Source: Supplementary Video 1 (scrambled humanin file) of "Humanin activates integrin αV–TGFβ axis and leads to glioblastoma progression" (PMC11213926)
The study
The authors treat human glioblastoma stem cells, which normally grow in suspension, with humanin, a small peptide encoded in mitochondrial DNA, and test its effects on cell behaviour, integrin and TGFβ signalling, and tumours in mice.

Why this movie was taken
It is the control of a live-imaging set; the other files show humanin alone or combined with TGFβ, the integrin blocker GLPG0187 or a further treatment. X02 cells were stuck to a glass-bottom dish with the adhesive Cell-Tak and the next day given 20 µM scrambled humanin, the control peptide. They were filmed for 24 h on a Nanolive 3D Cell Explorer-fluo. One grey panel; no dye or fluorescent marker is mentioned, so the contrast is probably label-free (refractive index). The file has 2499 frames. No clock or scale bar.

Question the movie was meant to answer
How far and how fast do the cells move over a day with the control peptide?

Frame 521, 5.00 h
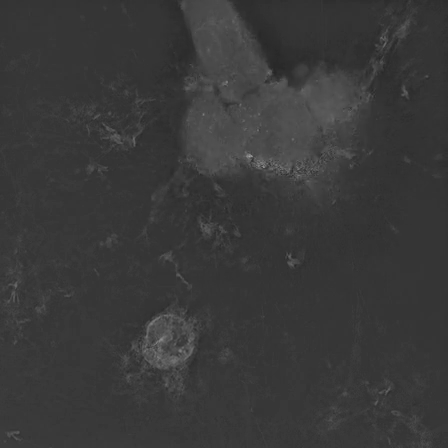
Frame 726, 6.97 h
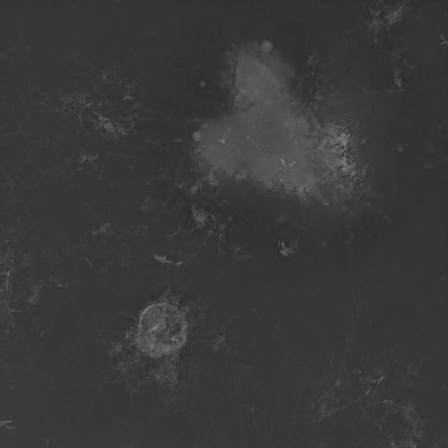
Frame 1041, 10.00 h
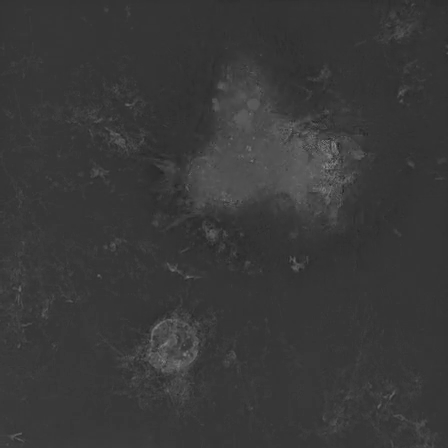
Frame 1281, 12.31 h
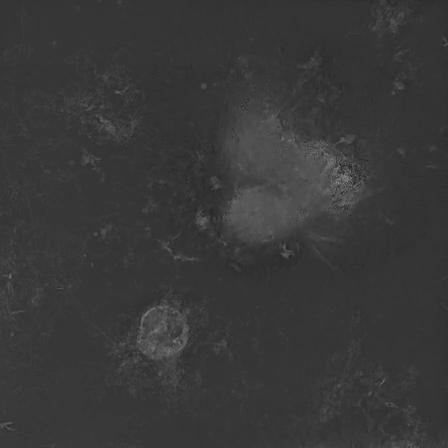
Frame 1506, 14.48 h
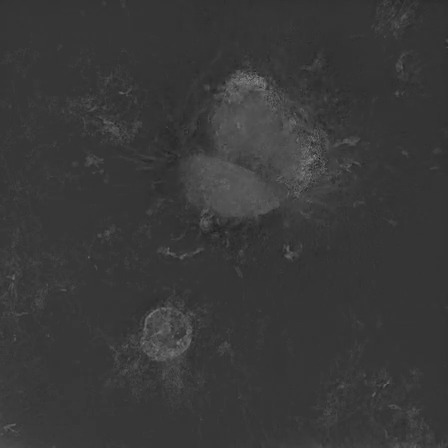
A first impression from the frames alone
A long-lived rough cap moves round the cluster's rim, appears at a second pole, condenses into a knob and then unravels. Seen: a coarse, high-contrast band lines the lower edge at 4.8-5.5 h and sits on one flank by 6.2-7 h. It stays there about ten hours whether that flank advances or retreats. A second patch forms at the upper cell's tip by 13.0 h and condenses into a dense knob (16.5-21.3 h), then opens into wrinkled sheets by 21.9 h. Inference: persistence through both directions of travel argues against ordinary leading-edge ruffles or a simple rear. It may be a reservoir of folded surface membrane taken up when spread area fell, drawn to poles by cortical flow and paid out on re-spreading. Known: rounded cells can store surplus surface in folds and microvilli. Alternatives: swept-up deposits, an overlapped thin cell, or reconstruction noise at a steep edge.

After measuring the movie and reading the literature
Shaggy patch stays hours on one side
In one filmed cluster of glioblastoma stem cells, a rough patch stayed on one side for about eleven hours while its fine detail kept changing; similar-looking tufts appear in other movies of the study, but what the patch is made of, and whether it stores spare membrane, could not be tested.

What the patch is made of could not be tested: the files hold no label, no z stack and no electron microscopy. The one available test of the membrane-store idea did not support it. The rest concerns one cluster, in one of five movies.

Seen. Glioblastoma stem cells in this control movie draw in over seven hours, from a spread group of about 32,000 pixels to a heaped cluster of about 19,000. A rough, bright patch appears on one side. It lines the lower edge near 5 h and occupies the right flank from about 6.5 to 18 h, roughly twice as textured as the rest of the rim. It stays while that flank advances some 33 pixels and withdraws. A second patch begins at the upper cell's tip at about 13 h and lasts to about 21-22 h.

Two parts of the first description are not confirmed. Rough material lay at the lower edge and right flank together for hours, so travel round the rim is not shown. The knob alternates between dense and open forms, and its final unravelling coincides with streaky noise round the whole cluster.

Inferred. The fine grain changes almost completely in three minutes, whereas glass deposits hardly change (0.37 against 0.95), so the patch is not simply adherent dirt. But smooth cell interior changes as fast (0.27), so some grain must be noise, and a fixed flake at the flank adds a static part.

By eye, look-alike tufts are clear in three of four other movies and weak in one. In one, MOESM6, the tuft on a retracting cell stays sharp when the plane changes and the glass crumbs fade, so that tuft is raised and real. Two results go against treating all these as one thing: the MOESM6 tuft marks a retracting rear while the main patch also sat on an advancing flank, and much of the MOESM3 material is static (0.92 after 60 frames). My reading, about 50%, is a domain of microvilli, ruffles or recoiled retraction fibres at one pole.

The store idea predicts that rough area and spread area move oppositely. Their changes are unrelated (rho 0.04) and the level relation changes sign. Tufts also sit on spread cells from the start in two other movies. Cluster footprint is a poor measure of spreading, so the idea is weakened, not refuted.

The paper uses these films only for speed and distance. Folded surfaces on rounded cells, glioma microvilli and blebs and glioblastoma retraction fibres are known. Only the long one-sided persistence, in one cluster, is left as new.

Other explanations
(1) Store of folded membrane filled on rounding and spent on re-spreading: about 15%. For: area drops from ~32,000 to ~19,000 px by 7 h while rough area rises from ~300-1,000 to ~1,500-2,500 px by 7-9 h, though with a dip to ~700 at 4.3 h; folded surface on rounded cells is known (PMC4807848). Against: changes are uncorrelated and the level relation changes sign; tufts sit on spread cells from the first frames in 2 of 4 other movies, MOESM3 and MOESM5. Weak test: cluster footprint mixes spreading, climbing and cells leaving the frame.
(2) Swept-up deposits or matrix: about 20% alone, and probably a part. For: deposits with a strand at the right flank at 1.4-4 h; a fixed flake at the flank remains after the cluster withdraws; coarse cap texture 0.43 at 60 frames; MOESM3 0.92. Against: on time-averaging, cap fine contrast falls from 7.2 to 2.5 while debris keeps 4.3 to 3.8; the knob is away from the flake.
(3) Reconstruction noise at steep edges: about 15% as sole cause, a real contributor. For: near-complete decorrelation per frame, texture spikes in single frames, late radial streaks. Against: confined to sectors; averaged images keep a bright rough patch; a sharp raised tuft in MOESM6.
(4) Overlapped thin or dying cell: not separable in the main movie, where several bodies overlap.

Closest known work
Nearest opened: PMC4807848 (passages): rounded CHO cells keep excess surface in folds and bleb-like protrusions. Same: convoluted surface after rounding. Differs: rounding within about 30-60 s after chemical detachment; no hours-long one-sided cap in the passages read.
PMC1142332 (passages): scanning EM of a human glioma line, blebs and filopodia on rounded cells, microvilli on fusiform cells. Differs: fixed, no polar cap or time.
PMC10826056 (passages): glioblastoma lines make retraction fibres and migrasomes. Differs: on the substrate, not a tuft carried by the cell.
PMC3619129 (abstract only): ERM proteins and flotillins in T-cell uropods; labelled, other cell type.
PMC5636814 (abstract only): flattened migrating Dictyostelium lack membrane reservoirs; a caution against the store reading.
Left as new: only the persistence, about eleven hours on one flank through advance and retreat, with a second pole arising, in one cluster.

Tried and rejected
Rough area against cluster area as a store test: no consistent relation, came out against the first reader. Drift or focus cycle as cause: rho 0.01 overall, -0.19 at 6-16 h. Static debris as the whole cap: rejected by frame-to-frame matching with glass debris as positive control, though a static part remains. Noise: not rejected for the finest grain; argued against as sole cause by sector confinement and averaged images. Turnover as an identifier: failed, since smooth cell interior decorrelates too (0.27). Centroid-based cap angle failed after about 17.5 h because two patches cancel; replaced by a kymograph. Not run: persistence and polarity of tufts in the other four movies, any measurement on MOESM4.

